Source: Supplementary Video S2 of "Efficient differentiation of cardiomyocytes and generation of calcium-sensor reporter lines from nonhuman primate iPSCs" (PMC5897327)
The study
The authors make induced pluripotent stem cells (iPSCs) from rhesus macaques, work out a chemically defined protocol to turn them into heart muscle cells (cardiomyocytes), and use CRISPR/Cas9 to insert genetically encoded calcium indicators at the AAVS1 safe harbor locus.

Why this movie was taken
It is part of the basic description of the calcium-sensor lines. Cultured cardiomyocytes derived from rhesus iPSCs carry GCaMP6s (green, brighter when intracellular calcium rises). The cells are in routine maintenance medium, which contains phenol red and adds background fluorescence. No drug treatment is mentioned for this movie. Single panel, green channel only, wide-field fluorescence microscope, with black borders at the sides. The methods give live imaging at 37 °C and 10 frames per second; the file contains repeated frames, so the real time per frame is uncertain. No clock or scale bar is printed, and the age of the culture is not stated.

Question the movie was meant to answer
Can a GCaMP6s signal be seen over background in this medium, and does it change over time and across the field?

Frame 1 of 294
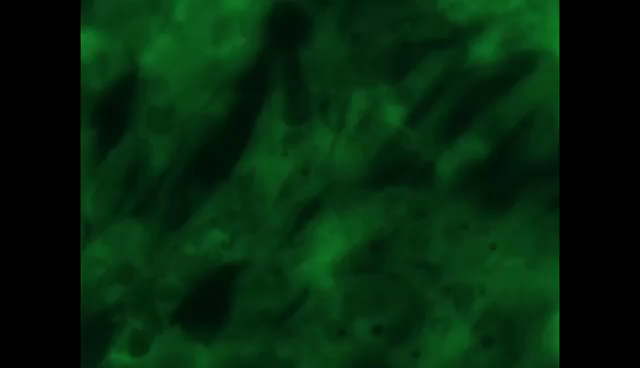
These heart muscle cells, grown from rhesus iPSCs, form a connected sheet that can beat without nerves. In cardiomyocytes generally, an action potential opens L-type calcium channels, and the entering calcium releases much more from the sarcoplasmic reticulum through ryanodine receptors. Calcium then binds troponin and triggers contraction, until SERCA and the sodium-calcium exchanger clear it and the cell relaxes. Gap junctions pass the excitation between neighbours. GCaMP6s, inserted at AAVS1, brightens when calcium binds its calmodulin domain; it decays slowly, so it should prolong each transient. The movie asks whether this signal rises above the phenol red background, and whether neighbouring cells change together.

At this moment the sheet glows unevenly but well above its dark areas, the brightest cells about four to five times brighter. One frame cannot say where in the calcium cycle the cells are: this could be a resting glow or a calcium peak. The brighter patches may hold more calcium, more sensor or simply thicker tissue. Elongated, roughly parallel dark areas run between the glowing cells and are probably gaps or cells with little sensor. Because they are so much darker, medium fluorescence alone cannot explain the glow, though cell autofluorescence could contribute. Small dark spots within the sheet could be vacuoles or debris. Only change over time will separate calcium signals from fixed differences.

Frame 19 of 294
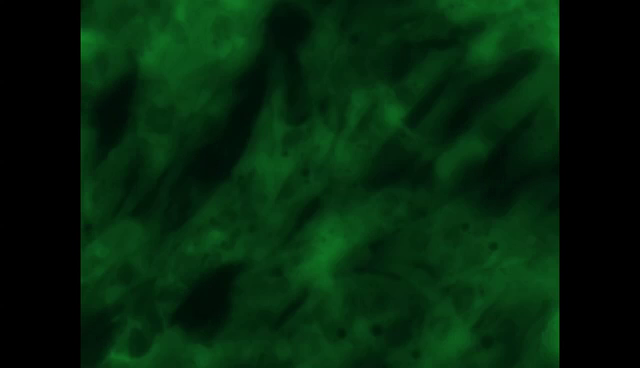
The sheet finishes one calcium transient and begins another, so the glow in frame 1 belonged to a calcium peak. The GCaMP6s signal fades stepwise to a low around frames 12 to 14, starts back at 15 and jumps between 17 and 18. Each camera image is held for three frames, so the steps are sampling. A fast rise and slow fall are what release through ryanodine receptors followed by clearance by SERCA and the exchanger would give. The sensor probably stretches the fall: purified GCaMP6s lets go of calcium with a half-time of about 0.35 s at 37 °C [PMC5138832].

Neighbouring cells dim and brighten almost together across the field, as expected if gap junctions spread each action potential quickly. The image at 15 to 17 catches the start: cells on the lower left have already brightened by nearly a fifth while those toward the upper right have not risen. Excitation therefore probably reaches the lower-left cells slightly earlier. The central cells lose much of their glow while the elongated cell to their right keeps more, which argues against a simple lamp flicker. Its residual glow could be resting sensor, background, or calcium that falls later. The dark gaps stay dark throughout.

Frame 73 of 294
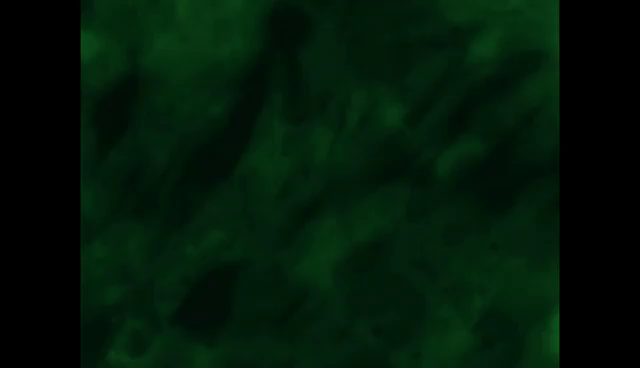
The sheet completes two beats and then clears its calcium again, so the transient is a repeating event. After a peak at frames 21 to 23, GCaMP6s falls to a low at 33 to 35, rises again from 36 to a peak at 39 to 41, and falls to another low at 51 to 53. A partial rise follows at 54 to 56, GCaMP6s is bright across the field from 57, and it then fades stepwise from 63 to a low at 72. Each rise takes one or two camera images and each fall four, the same asymmetry as before. During the fall, SERCA is probably refilling the sarcoplasmic reticulum for the next release while the exchanger exports the calcium that entered. Sensor kinetics may set part or most of that slow tail.

The three peaks match within about 2%, so calcium release appears similar from beat to beat and any sensor bleaching is small so far. In the partial rise at 54 the lower-left cells brighten by about a fifth while the upper-right patch does not change, the same order as at 15, so excitation again seems to arrive on the lower left first. The cells barely shift position, so this movie reports calcium cycling but not the strength of contraction.

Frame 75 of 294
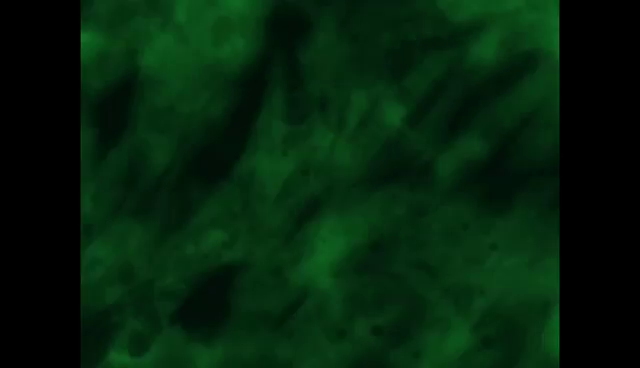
The sheet fires its next beat: cells that were still at low calcium in frame 74 brighten across the field by frame 75. So abrupt a rise suggests a regenerative trigger, in which calcium entering during the action potential sets off ryanodine receptors on a reloaded sarcoplasmic reticulum. No stimulation is described, so the beat is probably spontaneous. In human iPSC-derived cardiomyocytes, a weak inward-rectifier current [PMC10751953] and a funny current [PMC8235371] let the membrane drift to threshold between beats; sarcoplasmic calcium release may help.

This upstroke follows the main rises at frames 18, 36 and 57 by a similar spacing, 18 to 21 frames, so the rhythm is fairly regular. Each image spans three frames, so at the stated 10 images per second a beat would last roughly 0.6 to 0.7 s.

The central cells and those at the upper left gain about 24 units of GCaMP6s signal, the elongated cell to the right about 14. Its smaller gain could mean a later rise, weaker release or more fixed glow. Near-simultaneous brightening fits gap-junction coupling, but one image step cannot reveal where the beat began.

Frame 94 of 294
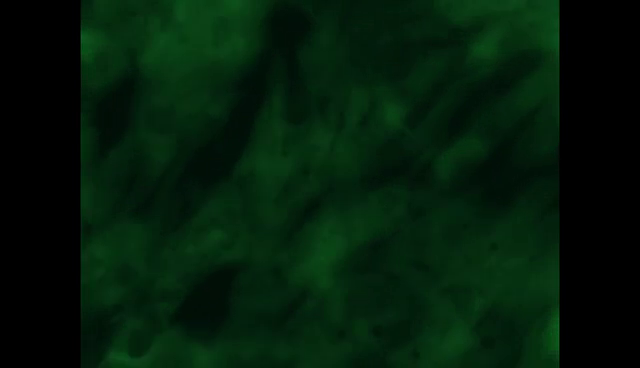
The sheet completes one whole calcium cycle and starts another. GCaMP6s keeps brightening after frame 75 to a peak near frame 78, so that frame caught the upstroke before its top. The signal then falls through frames 81 to 88 to a low near 91, and by 94 the cells are brightening again, about 18 frames after the last upstroke, so the beat stays fairly regular. Such regularity suggests one dominant pacemaker group driving the coupled sheet.

The partial rise caught at 93 to 95 again has a direction. The lower-left cells have brightened by about a quarter, the central cells by a little under a fifth, and the elongated cell and the upper-right patch by less than a tenth. Excitation therefore probably travels from the lower left toward the upper right, and the pacemaker may lie on that side, within or beyond the field.

The decay fills most of the cycle, and the lowest level lasts only one camera image. SERCA and the exchanger may still be clearing calcium when the next action potential arrives, or cytosolic calcium may already be low while calcium lingers on the slow sensor. The troughs therefore may not show true resting calcium. Frame 94 is dimmer than frame 78, probably because release is still under way rather than weaker.

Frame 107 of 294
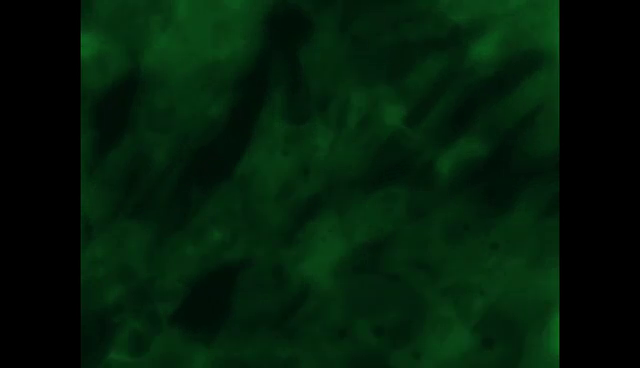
The sheet completes the beat that began at frame 94, confirming that frame 94 caught calcium release still under way. GCaMP6s is bright across the coupled cells by frame 96 and stays close to that level at 101. This peak follows the one near frame 78 by about 20 frames, so the rhythm is holding.

The short, rounded top is partly a difference between regions. From 96 to 99 the lower-left and central cells already dim slightly while the elongated cell and the upper-right patch still brighten, as if the right side ran a little behind. The signal then falls in even steps through 102 to 107, with no sign yet of a flat resting phase. Part of this steady decline may be the sensor itself, since purified GCaMP6s releases calcium with a half-time near 0.35 s at 37 °C [PMC5138832], not much faster than the beat.

By 107 the central cells have lost most of their signal, while the elongated cell to their right still glows well above its earlier trough, as does the upper-right patch. That remaining glow is therefore at least partly calcium still waiting to be cleared, or bound to the sensor, rather than fixed fluorescence.

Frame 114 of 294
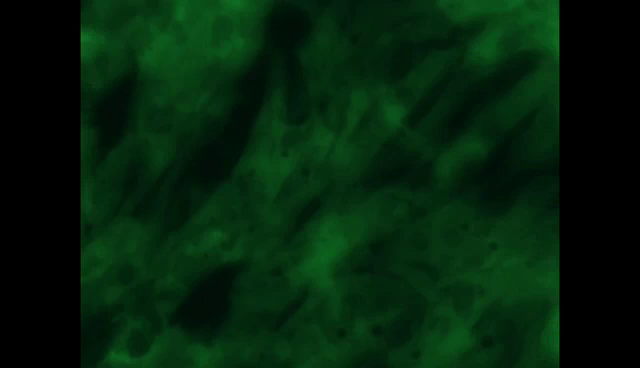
The sheet finishes clearing calcium and fires again with little pause. GCaMP6s dims at frame 108 and a little more at 111, then brightens across the field at 114. The lowest level is held for a single camera image, so any true pause between beats is no longer than about a tenth of a second at the stated rate. The shrinking steps suggest that clearance is approaching balance with leak and entry, or that the sensor has nearly finished releasing calcium.

No gradual global calcium rise precedes the upstroke. Pacemaker cells could still be drifting to threshold through membrane currents or small local releases, which this sensor and compressed video could miss. The upstroke comes about 20 frames after the one at 94, so the rhythm holds.

The central cells again gain most, and the elongated cell to their right gains less. Small rounded spots stay dark as the surrounding cytosol brightens, so they probably lack responsive sensor, as vacuoles, nuclei or overlying debris would.

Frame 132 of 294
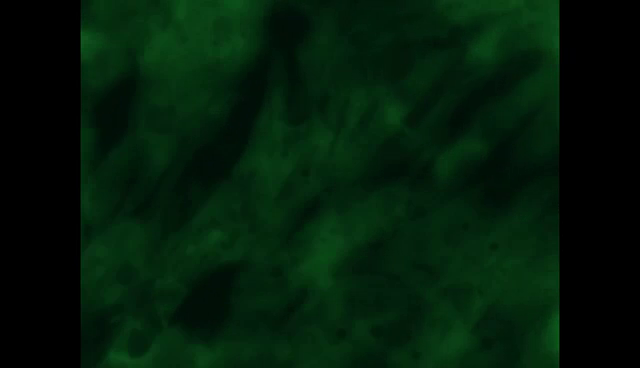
The sheet completes another calcium transient and begins the next. GCaMP6s peaks near frame 117, is slightly lower at 120, falls clearly by 123 and continues down to a low near 129. By 132 the cells are brightening again, about 18 frames after the last upstroke, so the rhythm is roughly maintained. Frame 132 is dimmer than 114, probably because it catches an earlier part of release rather than a weaker beat. As in earlier partial rises, the lower-left cells have gained a larger share than those toward the upper right.

The cells are still losing signal between 126 and 129, so any pause before this beat is at most one camera image long.

The elongated cell right of centre holds its glow through 120 while the central cells already fade, lags behind them at 123 and 126, then dims further by 129. Its brightness therefore follows calcium but falls later, perhaps through slower SERCA or exchanger activity, a longer action potential or a larger calcium load. The upper-left cells keep more glow at the trough than the central cells, which thicker tissue or more resting sensor could explain.

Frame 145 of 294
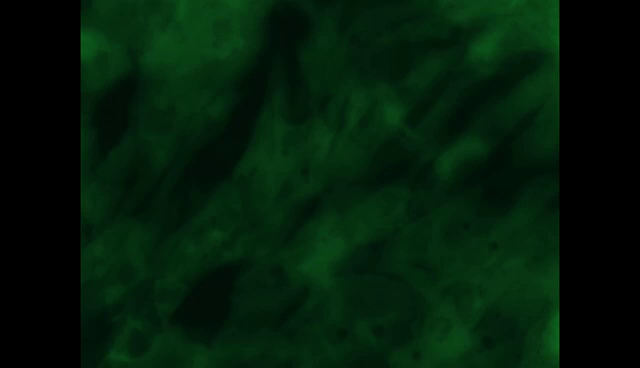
The sheet completes the release that was starting at frame 132 and has cleared much of that calcium by 145. Frames 132 to 134 show one camera image, so the apparent hold is not a pause in release. GCaMP6s then brightens sharply across the cells at 135. An action potential that began partway through the image at 132 would give just this partial step followed by the full one.

The average signal stays high through 140, but the cells are not all doing the same thing: between 135 and 138 the lower-left and central cells begin to dim while the elongated cell and the upper-right patch still brighten. The sheet then dims in even steps at 141 and 144, as expected if clearance and sensor unbinding proceed without interruption.

The central cells are again about as dim at 145 as at 132, yet the elongated cell to their right is brighter than it was then. That supports later or slower calcium clearance there, on top of any fixed glow, and suggests that coupled cells share a trigger but not identical timing or calcium handling.

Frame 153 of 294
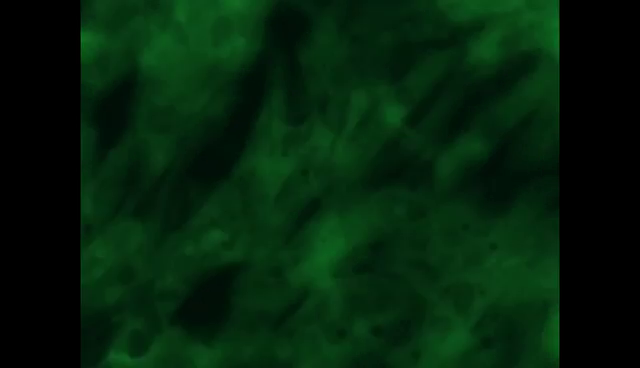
The sheet finishes clearing calcium and fires its next beat. GCaMP6s drops at frame 147 and slightly more at 150, then brightens across the coupled cells in a single step at 153. The lowest level again lasts one camera image, so the cells show no long rest between beats. The upstroke comes 18 frames after the previous main rise, so the rhythm holds.

This rise has no visible partial start, unlike the one around frame 132. The likely reason is where the action potential falls relative to the camera images, rather than a separate early release in some beats.

The elongated cell right of centre does dim at the trough, confirming that part of its glow follows calcium. At 153 it is only slightly above its level at 145, while the central cells are well above theirs. Its calcium may rise late as well as clear late, perhaps through later excitation or slower release, or its transient may simply be smaller.

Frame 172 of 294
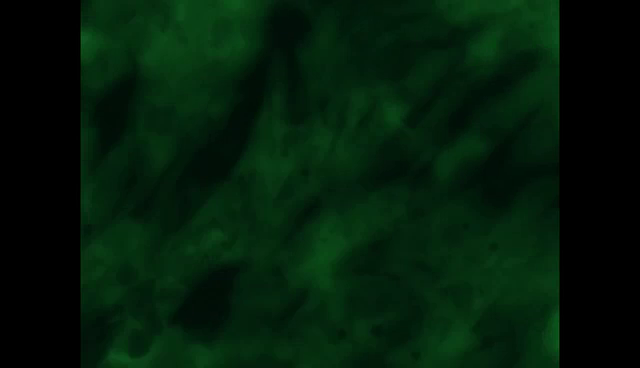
The sheet completes another calcium cycle and starts the next. GCaMP6s keeps climbing after the abrupt step at frame 153, is brightest near 156 and stays high at 159, then falls through 163 and 166 to a low near 169. By 172 the upper-left and central cells are brightening again, about 19 frames after the last upstroke, so the rhythm holds. Frame 172 is dimmer than 153, probably because it catches an earlier part of release.

The elongated cell right of centre brightens further between 153 and 156, so its modest level at 153 was at least partly a late rise rather than only a smaller transient. It still glows at 163 and 166 while the central cells fade, and at 172 it has gained little as they recover. This repeated lag fits either delayed excitation through weaker coupling or slower calcium release and removal; fluorescence without a voltage signal cannot separate them.

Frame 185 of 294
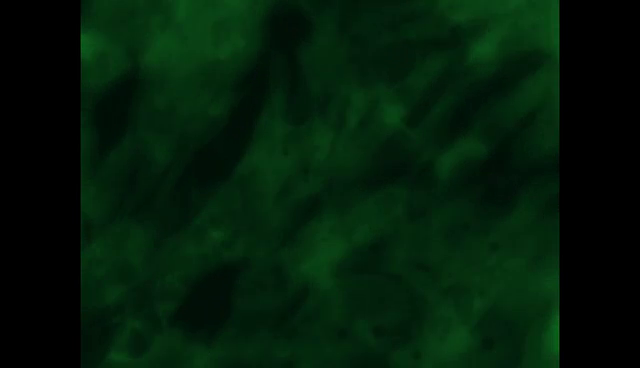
The sheet finishes the release that began at frame 172 and clears most of that calcium by 185. GCaMP6s jumps across the coupled cells at 174, keeps nearly the same average at 177, then falls in even steps at 180 and 183. During the flat top the lower-left and central cells already dim slightly while the elongated cell and the upper-right patch are still at or near their maximum, so the top is broad partly because the two sides are out of step.

Frame 172 therefore caught a partial rise, like frames 94 and 132, whereas the rises at 114 and 153 were abrupt. Because partial and abrupt starts roughly alternate while peaks look similar, frame timing explains them better than beat-to-beat alternation in calcium release.

The elongated cell right of centre brightens by 174 with its neighbours, so any delay in its rise is less than one camera image. It still glows at 181 and 183 as the central cells fade, making a late fall the more consistent difference, on top of some fixed glow.

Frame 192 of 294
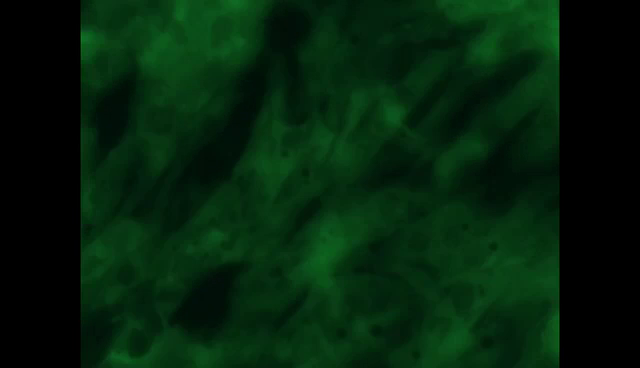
The sheet finishes clearing calcium and fires again. GCaMP6s falls once more at frame 186 and slightly at 189, then brightens across the coupled cells in one step at 192. Only the last of these images is near the floor, so clearance and sensor unbinding run almost up to the next action potential.

Abrupt rises at frames 75, 114, 153 and 192 are each 39 frames apart, with a partial rise near the middle of each interval. Since each image spans three frames, a steady beat of about 19.4 frames, or six and a half images, would fall alternately on and between images, so this spacing strengthens the frame-timing explanation. It also suggests a stable pacemaker, though subtle beat-to-beat alternation remains possible.

The elongated cell right of centre dims at the trough. By 192 it is modestly brighter than at 185, while the central cells far exceed their level then. As at 153, its transient is slower to rise, smaller, or both.

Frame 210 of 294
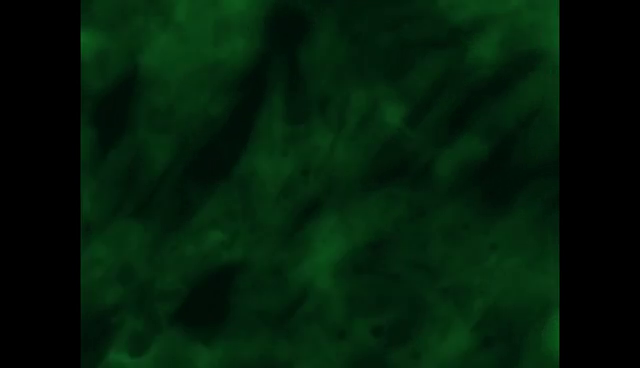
The sheet completes another calcium cycle and starts the next. GCaMP6s brightens slightly beyond frame 192 to a peak near 195, stays high at 198, then falls through 201 and 204 to a low near 207. By 210 it has partly recovered across the coupled cells. This partial rise, 18 frames after the last upstroke, comes where the alternating frame-timing pattern predicted, so it probably shows release still under way rather than a weak beat. The lower-left cells have gained about two fifths by 210, the upper-right patch only about a seventh, the same order as in earlier beats.

The upper-left cells lose much of their glow by 207 and regain a clear part of it by 210. Thick tissue or resting sensor may raise their baseline, as I suggested earlier, but a large share of their signal follows calcium.

The elongated cell right of centre stays bright through 198, outlasts the central cells at 201 and 204, and recovers modestly by 210. Its late fall recurs beat after beat, but the upper-right patch and the other cells on that side behave similarly. The lag is therefore probably a property of the region, through later excitation or longer transients, rather than of that one cell.

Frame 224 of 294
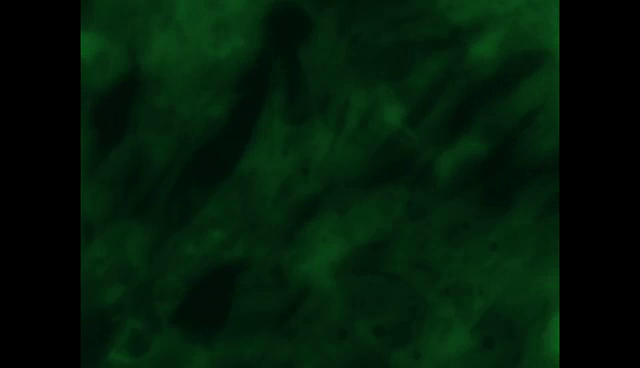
The sheet finishes the release caught at frame 210 and clears most of that calcium by 222. GCaMP6s jumps across the coupled cells at 213, is slightly lower at 216, then falls steadily at 219 and 222. The unchanging signal from 210 to 212, and again from 222 to 224, is one camera image held for three frames, so neither release nor clearance needs to have paused.

The partial start at 210 resembles the one at 132, four beats earlier, but is further advanced, which fits a beat slightly shorter than six and a half images drifting past the camera timing. At the stated 10 images per second the beat would last about 0.65 s, or a little over 90 beats per minute; this depends on the stated rate applying to this movie.

The elongated cell right of centre still stands out at 219 to 224 as the central cells fade, again consistent with later clearance on top of fixed glow.

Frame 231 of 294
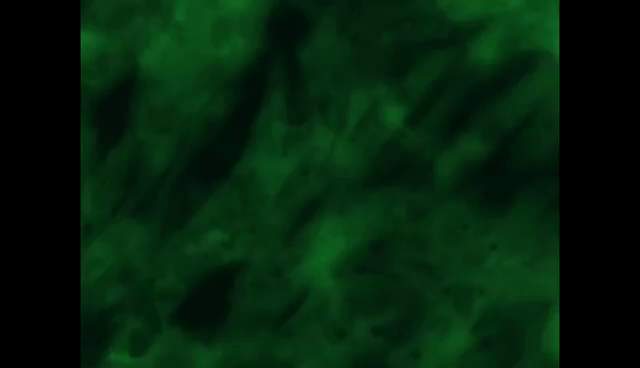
The sheet clears the last of its calcium and fires again. GCaMP6s falls at frame 225 and is almost unchanged at 228, before brightening across the coupled cells in one step at 231. This beat does show a short low phase, two camera images long, though the lower-left cells are already very slightly brighter at 228 while the upper-right patch is still fading. Clearance probably balances leak during this time as the pacemaker cells approach threshold, with membrane drift that a calcium sensor cannot show.

This upstroke comes exactly 39 frames after the one at 192, as the frame-timing pattern predicted, so the pacemaker has stayed stable over many beats. One camera image covers about a tenth of a second at the stated rate, enough to hide most of the spread of excitation within a single step.

The central cells gain strongly and have nearly reached their peak at 231, while the elongated cell right of centre is only moderately brighter than at 224, as at 153 and 192. The dark gaps barely brighten, so the rise comes from the cells rather than the medium.

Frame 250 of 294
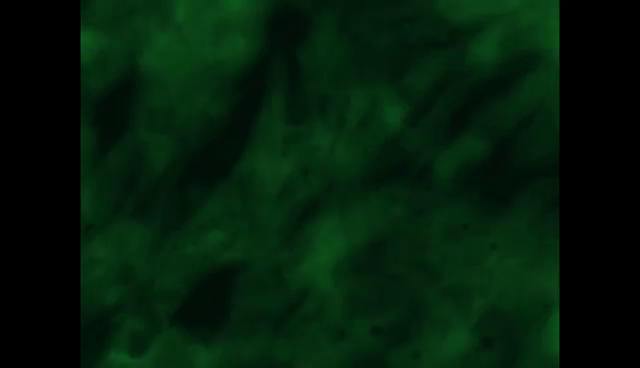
The sheet completes another calcium cycle and begins the next. GCaMP6s brightens a little further after frame 231 to a peak near 234, eases by 237, falls clearly through 241 and 244 and reaches a low near 247. By 250 the coupled cells have partly brightened, about 18 frames after the last upstroke and 39 after the partial rise at 210. The alternation of abrupt and partial starts therefore continues, so 250 probably catches release under way rather than a weaker beat.

The bright cell just below centre nearly fades into its neighbours at 247, then recovers strongly by 250, so most of its brightness follows calcium. Its large swing could mean greater release, but thicker tissue or more sensor would also enlarge it. Inserting GCaMP6s at one locus does not guarantee equal expression: a calcium sensor placed at AAVS1 in human iPSCs was expressed in a variable fraction of the cardiomyocytes made from them and was often silenced [PMC7401084].

The elongated cell right of centre again stands out at 241 and 244, dims by 247 and recovers only modestly by 250, repeating its late-clearing pattern.

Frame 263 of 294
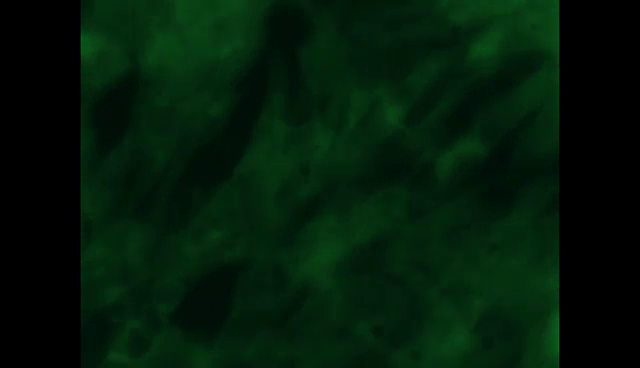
The sheet completes the release caught partway at frame 250 and clears most of that calcium by 263. GCaMP6s rises sharply across the coupled cells at 252 and holds near its peak at 255, where the lower-left and central cells have begun to dim but the right side has not. It then falls in even steps at 258 and 261.

The bright cell just below centre swings most, nearly doubling between trough and peak, while the elongated cell right of centre still stands out at 261 and 263, again consistent with later clearance plus fixed glow. A thin strand runs from the bright spot above and left of the elongated cell toward it. It may be a cell process linking them, but it proves no electrical junction.

This sequence resembles that from 172 to 185, four beats earlier, but it is not a replay: the partial rise at 250 is further advanced than the one at 172, and the peak is about 3% lower. A regular beat slightly shorter than 19.5 frames explains the likeness, so the pacemaker stays stable, while the slow loss of brightness is probably sensor bleaching.

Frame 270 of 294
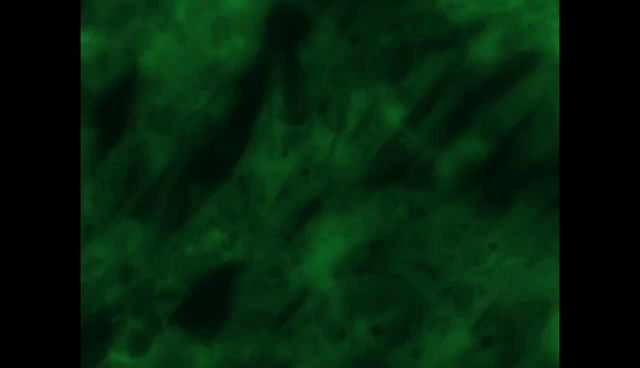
The sheet clears the last of its calcium, rests briefly and fires again. GCaMP6s drops at frame 264 and its average then stays level through 269, two camera images, before the coupled cells brighten in a single step at 270. The level average hides opposite trends: at 267 the lower-left cells have begun to rise while the upper-right patch is still fading. With no visible calcium ramp across the sheet before this, the trigger is more likely a membrane event that this sensor cannot report, although small local releases could be missed.

This abrupt rise comes exactly 39 frames after the one at 231, which fits a steady pacemaker.

The bright cell just below centre and the upper-left cells gain strongly, and the bright cell is already at its peak level at 270. The elongated cell right of centre is only moderately brighter than at 263. The thin strand beside that cell remains faintly visible at the trough, so resting sensor or autofluorescence probably contributes to its signal.

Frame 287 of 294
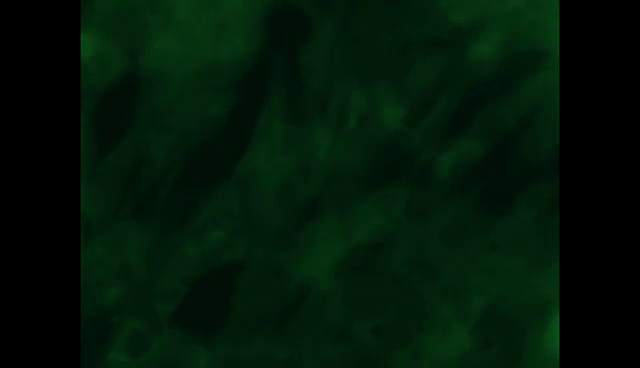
The sheet finishes the release that began at frame 270 and clears that calcium without firing again by 287. GCaMP6s is near its peak at 273, eases by 276, falls clearly by 279, barely changes to 281, then fades to a low at 287. SERCA and the exchanger probably remove calcium throughout, so the flat step at 279 to 281 is more likely a repeated exposure than paused clearance. The next beat would be due about two frames later, so its absence does not break the rhythm.

The bright cell just below centre loses most of its glow, while the elongated cell right of centre stands out through 284 and dims by 287, repeating its slow clearance. The small rounded dark spots almost merge with the cytosol at the trough, as expected if they lack responsive sensor.

The glow left at 287 combines medium, autofluorescence and resting sensor, and the cells' calcium signal rises well above it at each peak.

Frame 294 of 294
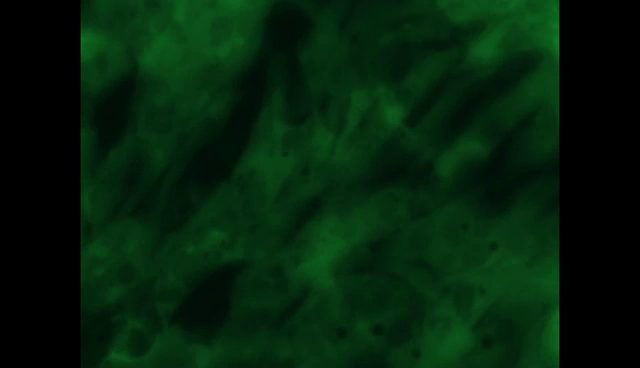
The sheet fires one last beat, and the movie ends with its calcium just past the peak. GCaMP6s brightens partway across the coupled cells at frame 288, is held there through 290 as one camera image, and steps up again at 291. At 294 the average eases by a few percent: the lower-left cells have already lost about a tenth and the central cells about 7%, while the elongated cell and the upper-right patch have gained slightly. Clearance has therefore begun on one side while the other is still reaching its peak; the rest of the fall is not shown.

The partial start, 18 frames after the last upstroke, again alternates with the abrupt ones. It is further advanced than those at 210 and 250, as a steady beat slightly shorter than six and a half images would produce.

The dark gaps stay dark, and small rounded spots reappear against brighter cytosol. Across the movie, the sensor reports repeated, field-wide calcium transients above background, starting and ending slightly later toward the right; how they relate to force, voltage or the beat's exact origin remains unseen.

